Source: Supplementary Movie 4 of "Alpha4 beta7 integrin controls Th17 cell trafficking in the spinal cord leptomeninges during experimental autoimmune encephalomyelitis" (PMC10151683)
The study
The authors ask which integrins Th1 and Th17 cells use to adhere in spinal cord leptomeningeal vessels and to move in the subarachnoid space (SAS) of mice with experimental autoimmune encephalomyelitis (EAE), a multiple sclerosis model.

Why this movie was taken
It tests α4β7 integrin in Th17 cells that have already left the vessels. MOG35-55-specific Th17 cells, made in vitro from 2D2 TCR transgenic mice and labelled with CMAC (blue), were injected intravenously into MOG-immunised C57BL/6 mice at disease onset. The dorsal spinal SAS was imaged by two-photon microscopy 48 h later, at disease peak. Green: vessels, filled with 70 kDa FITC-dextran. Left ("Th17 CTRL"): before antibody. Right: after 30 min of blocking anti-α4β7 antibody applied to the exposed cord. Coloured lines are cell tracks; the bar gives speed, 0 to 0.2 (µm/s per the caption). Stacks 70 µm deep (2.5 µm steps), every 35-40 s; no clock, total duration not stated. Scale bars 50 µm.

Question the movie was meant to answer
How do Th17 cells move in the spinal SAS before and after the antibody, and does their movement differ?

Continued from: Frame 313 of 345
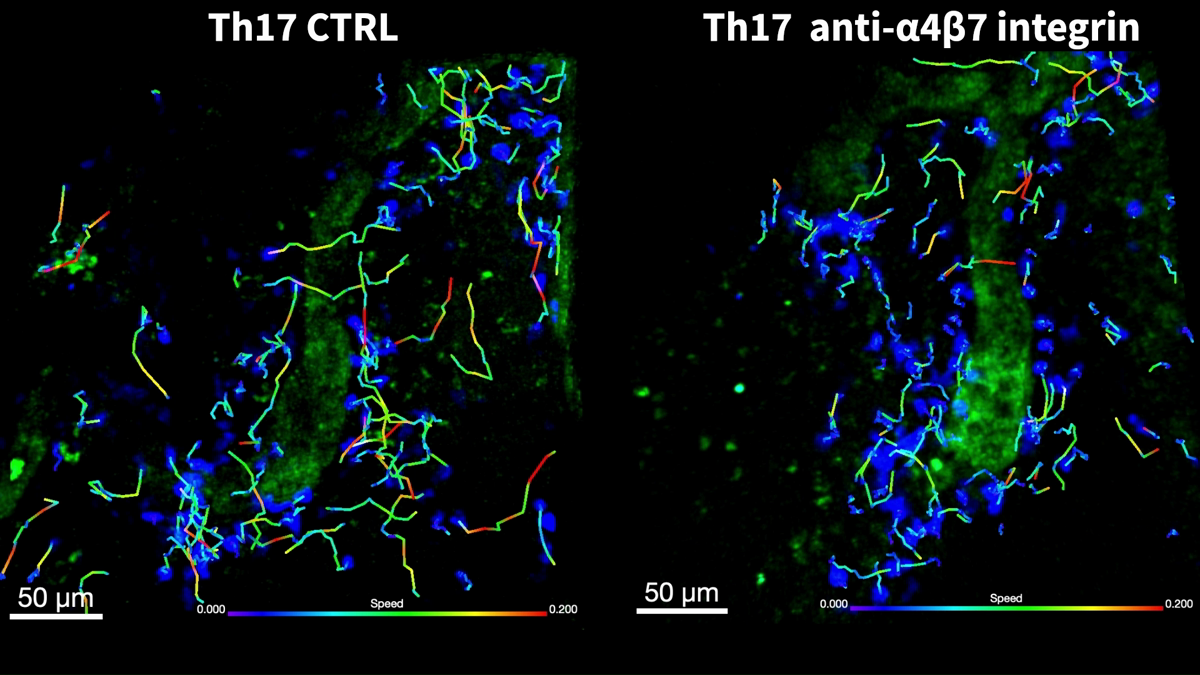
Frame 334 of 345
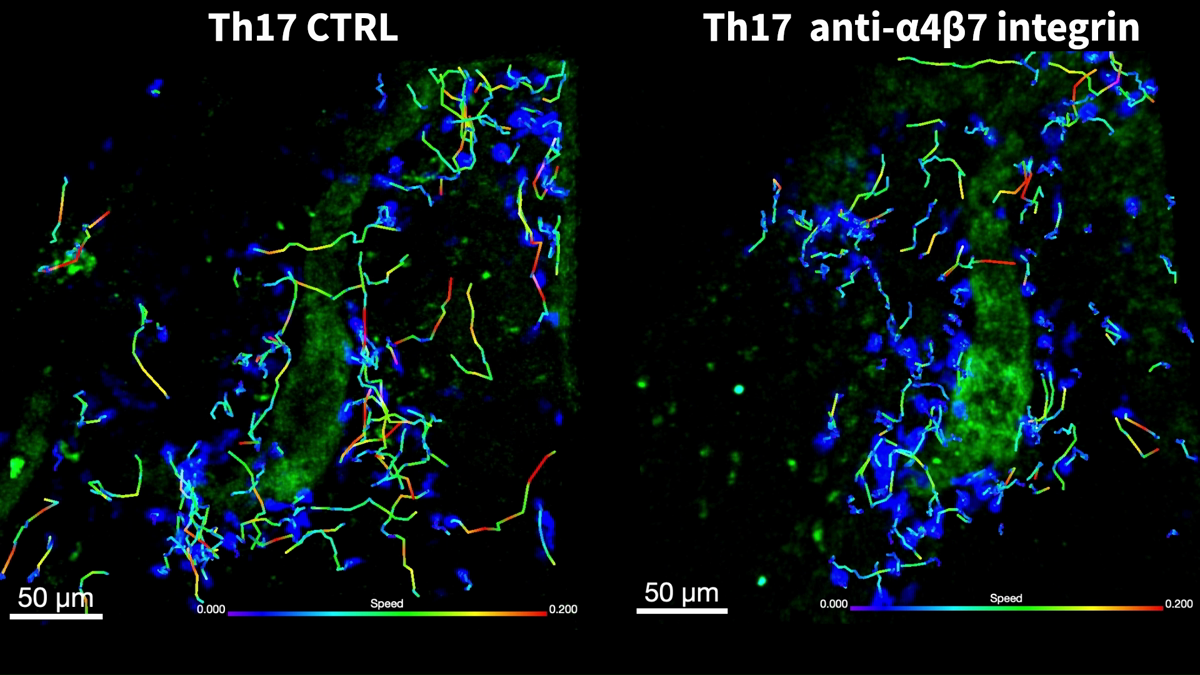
Most Th17 cells in both conditions gain little ground over this short stretch, but the contrast persists: untreated paths are generally longer and faster, whereas blocked cells mostly stay local. Before antibody, the cell already beyond the vessel's outline advances roughly another 8 µm into the tissue, with the labelled cell still at its track's tip, and an elongated cell close to the wall makes a near-top-speed step of similar length.

After α4β7 blockade, the row along one vessel wall remains nearly fixed. An isolated cell in the nearby tissue is the exception: it adds about 10 µm at near-top speed, and its body is clear at the track's tip, so this fast run is not just a linking error. Two paths near the upper vessel also lengthen, although without clear cells at their tips. These exceptions suggest that α4β7 helps sustain movement without being essential for every step, with other integrins or low-adhesion crawling probably filling in.

The upper cluster and neighbouring dextran dim together, so a depth shift probably explains the fading. The additional cell I noted over the lower lumen is also no longer distinct, further weakening re-entry, while the remaining overlapping cell stays put.

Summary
Th17 cells that have left leptomeningeal vessels patrol the subarachnoid space by stop-and-go crawling, as reported before for Th17 cells in this model [PMC6813462], using the outer vessel wall both as a parking place and as a route. Most labelled cells already lie outside the dextran-filled lumen at frame 1. Short mixed tracks appear by frame 16. Before antibody, cells run, turn and restart: a cell over the vessel's outline at frame 91 emerges beyond it by frame 151, and another has followed the wall for just over 40 µm by frame 241. By frame 334 many paths span tens of micrometres. After α4β7 blockade, cells keep crawling, but mostly in short, bent, slow paths, while rows along the wall hold position. A minority still runs fast. α4β7 therefore probably helps turn motor activity into sustained displacement, with other integrins or low-adhesion crawling filling in. The movie holds 23 successive images, each shown for 15 frames; if each is one stack, 35-40 s apart, it spans about 13-15 min.

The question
Before antibody, Th17 cells make longer, faster, repeatedly redirected runs; after anti-α4β7, most make slow, local moves. Frames 91 and 151 show the difference emerging, and frames 271 and 334 show it most clearly. By frame 316 the drawn paths, leaving out the slowest steps, total roughly 2.9 mm before and 1.8 mm after antibody, with broadly similar numbers of labelled cells. About 48% of that length before and 35% after exceeds 0.1 µm/s, and 17% and 9% exceed 0.15 µm/s. The slowing is thus clear but partial. These are estimates from projected, overlapping tracks, not cell-by-cell statistics. No control antibody is shown. In the companion movies, Th17 cells slow similarly after anti-α4, whereas Th1 cells change little, which argues against imaging stress alone. The treated field also shifts: labelled cells and dextran fade together in the tissue on one side of the vessel, while labelled cells brighten on the other, probably a change of depth that could shorten tracks. Reduced traction is my interpretation; stronger retention by phagocytes or matrix remains possible.

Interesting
1. The outer vessel wall holds some Th17 cells while others crawl past, and untreated cells crossing its outline emerge without being swept away. Local ligands or antigen-presenting perivascular macrophages could decide who stays. I am confident of the mixed behaviour, less of the cause. Labelling macrophages, collagen and VCAM-1, with a T-cell calcium reporter and 3D tracking, would test it.

2. A minority stays fast after blockade. One blocked cell probably crosses the vessel's outline (frames 241-256), since its body is seen partway, and an isolated one runs fast near the end with its body at the track's tip. They may use α4β1 or LFA-1, crawl with little adhesion, or have escaped the antibody. LFA-1 is a good candidate: blocking it cut Th17 speed in this space from 3.5 to 2.6 µm/min [PMC6813462]. Confidence is moderate. Combined blockade, an isotype control and antibody-penetration staining would help.

3. An untreated cell runs out of the upper cluster, slows beside a ring of dextran-rich vesicles (frames 91-121) and stays nearby, and a second cell joins it by frame 196. The ring is probably a phagocyte, so cells may pause there to sample antigen, but the overlap could be one of projection and confidence is low. A macrophage reporter with a T-cell calcium sensor would test it.

